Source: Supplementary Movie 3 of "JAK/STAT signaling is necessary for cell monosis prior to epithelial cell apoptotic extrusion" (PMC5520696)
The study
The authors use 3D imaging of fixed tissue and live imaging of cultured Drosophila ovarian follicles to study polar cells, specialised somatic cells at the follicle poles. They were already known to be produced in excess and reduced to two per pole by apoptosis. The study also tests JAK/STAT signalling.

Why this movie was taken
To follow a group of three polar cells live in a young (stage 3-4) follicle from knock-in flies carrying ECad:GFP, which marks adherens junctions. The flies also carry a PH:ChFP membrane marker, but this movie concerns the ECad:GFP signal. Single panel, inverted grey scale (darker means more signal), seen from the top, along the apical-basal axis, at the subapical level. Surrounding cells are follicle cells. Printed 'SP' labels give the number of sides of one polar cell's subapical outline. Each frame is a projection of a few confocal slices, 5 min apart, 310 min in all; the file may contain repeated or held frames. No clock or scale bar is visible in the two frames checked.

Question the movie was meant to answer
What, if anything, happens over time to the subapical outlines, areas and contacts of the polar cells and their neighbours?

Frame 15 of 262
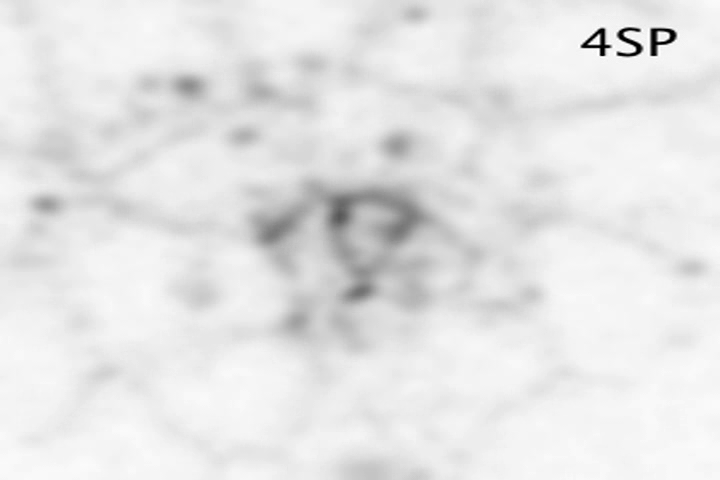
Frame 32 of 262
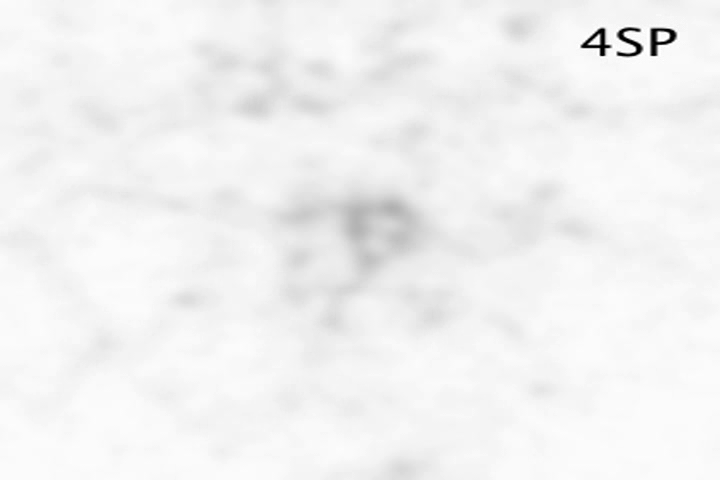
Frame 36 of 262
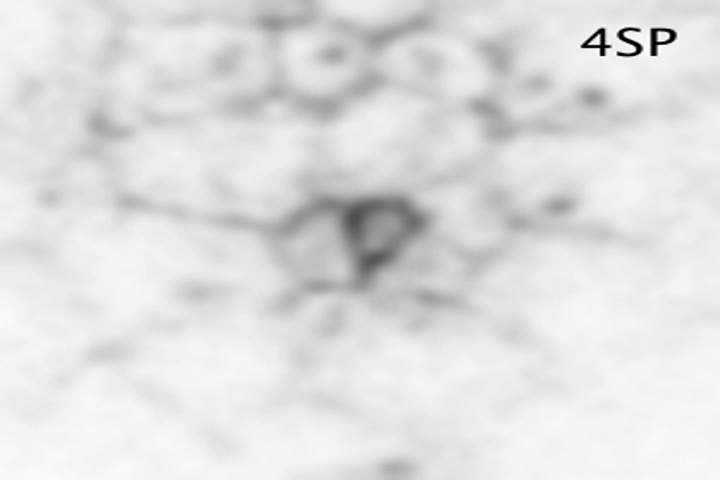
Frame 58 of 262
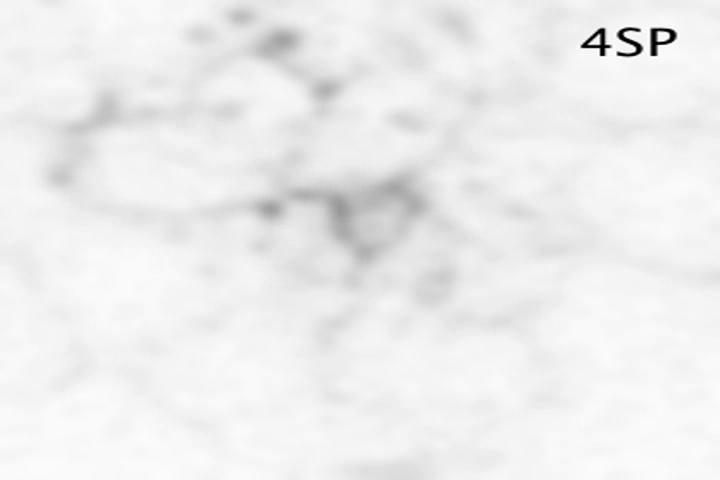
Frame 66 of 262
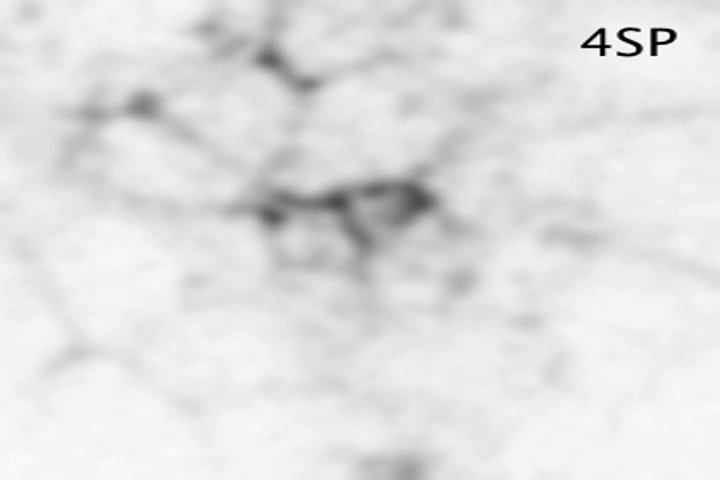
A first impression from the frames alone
The apex narrows between the sisters but keeps most of its length at right angles to them. The middle cell begins as a wedge about as wide as it is long (frames 15-36). It becomes an oval (149), then a lens (203-216) and a narrow ring (261), while its long dimension changes little by eye. A purse-string closing evenly would give a shrinking circle. Loss of width fits shortening of the side facing the large follicle cell, or the sisters pressing inward. Basis: the outlines are seen; the force interpretation is a guess.

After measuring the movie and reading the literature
Doomed polar cell's top narrows, barely shortens
In one filmed fly follicle, as two sister cells wrapped around a surplus polar cell, the outline of its top lost about half its width between the sisters but only about a seventh of its length, becoming a lens rather than a small circle.

A surplus polar cell in the fly ovary is eliminated after its two sisters wrap it. The first reader saw its apical outline lose width between the sisters while keeping its length, and suggested border-specific forces. No force, myosin or single-border measurement is possible or was made here, so that part stays untested.

The shape change is real in the one cell filmed. The file repeats 62 images to make 262 frames and is stretched about 1.5-fold sideways. The cell therefore did not begin as wide as long; its true aspect was already about 1.4. After correction I traced the E-cadherin belt in all 62 images. Areas fell from 6.8 to 3.1 square micrometres, matching the authors' graph. Width fell 48% (2.55 to 1.33 um) and length 15% (3.51 to 3.00 um). Even-shrinking synthetic rings kept their aspect under the same tracing.

Several results limit this. Narrowing is not steady: much occurs between frames 6 and 19, when length also falls, and frames 15-126 show no net trend. Fast area changes are isotropic; only the net change is not. The long axis tilts up to about 26 degrees from perpendicular. Eight films were concatenated and each image follows the brightest plane, so the abrupt early step may be partly technical. From frame 126 the narrowing persists, more weakly (width -22%, length -1% with wide limits).

The simplest account is geometric: the cell loses its follicle-cell border and keeps its sister borders, so a shrinking wedge becomes a lens. The chord beside the large follicle cell does end at 0.41 of its start, but mid-height width had already fallen to 0.76 earlier, which that account does not predict. Even shrinkage is disfavoured; even tension is not.

One further follicle, Movie 4, agrees qualitatively: averaged images show two sister-facing borders merging into one line. Frame by frame, both borders were resolved in only 2 of 10 early images, and length also declined somewhat, then strongly after sealing.

The paper already contains most of this: lens states in this movie, sealing 'into a line', and, at lateral level in 31 fixed groups, sister contacts retained while the follicle-cell contact vanishes. It plots only area at the belt; the two axes are what remains new. Six searches found no closer report.

Next test: segment each border in several follicles from before envelopment, with myosin imaging and recoil.

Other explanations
(1) Even purse-string in which all lengths scale equally: disfavoured as the net shape change in this cell (ln(L/W) +0.46, 0.33 to 0.61; even-shrink synthetics do not reproduce it). For it: fast area changes are isotropic, and so may a pulsing component be. Even TENSION is not excluded, since unequal border stiffness, adhesion or anchoring could give a lens. Even net strain: 0.05.
(2) Sisters actively pressing inward or spreading: fits the early mid-width loss and the retained group width; untested; the published sister areas show no lasting change. Contributor: about 0.35, cannot tell.
(3) Stretched file: explains the false 1:1 start, but a constant stretch cannot change the axis ratio over time. Rejected as cause of the change.
(4) Focus or splicing: each image projects slices around the brightest E-cadherin plane, eight films were concatenated and StackReg was applied. Could explain area wobbles and the abrupt f6-f19 drop. Within f126-259 the trend is weaker but present (ln(L/W) +0.24, 0.02 to 0.40; width -22%, length -1%, -24 to +23). Major role: 0.12.
(5) Follicle tilt foreshortening x: outer sister edges do not close in, by eye; not measured further. 0.05.

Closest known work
Nearest opened: PMC5520696 (source): same cells, lens and line-sealing, with contact lengths at lateral level. Left as new: only the two axes of the belt measured over time in one movie, where the paper plots area. PMC9473917 (passages opened): E-cadherin and JAK/STAT, cites monosis; no axis measurement in the passages read. Not opened, abstracts only: PMC9233712, apical constriction in notum extrusion, different tissue; PMC5805408, JAK/STAT and apical pulsatile contraction in follicle elongation, not polar cell removal.

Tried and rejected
A raw-darkness contour tracker pulled too far inward and was replaced by ridge tracking, whose areas match the published graph. Stronger outward bias leaked into neighbours in some frames (f11, f71, f83, f220, f225, f237), so the weakest bias was used. Belt brightness as evidence of a follicle-side cable: follicle/sister-side ratio 0.97-1.31 with no steady trend, so uninformative. Two scripts failed technically. Per-frame peak finding in Movie 4 was patchy. Six literature searches found no separate report of axis-resolved narrowing in polar cells.

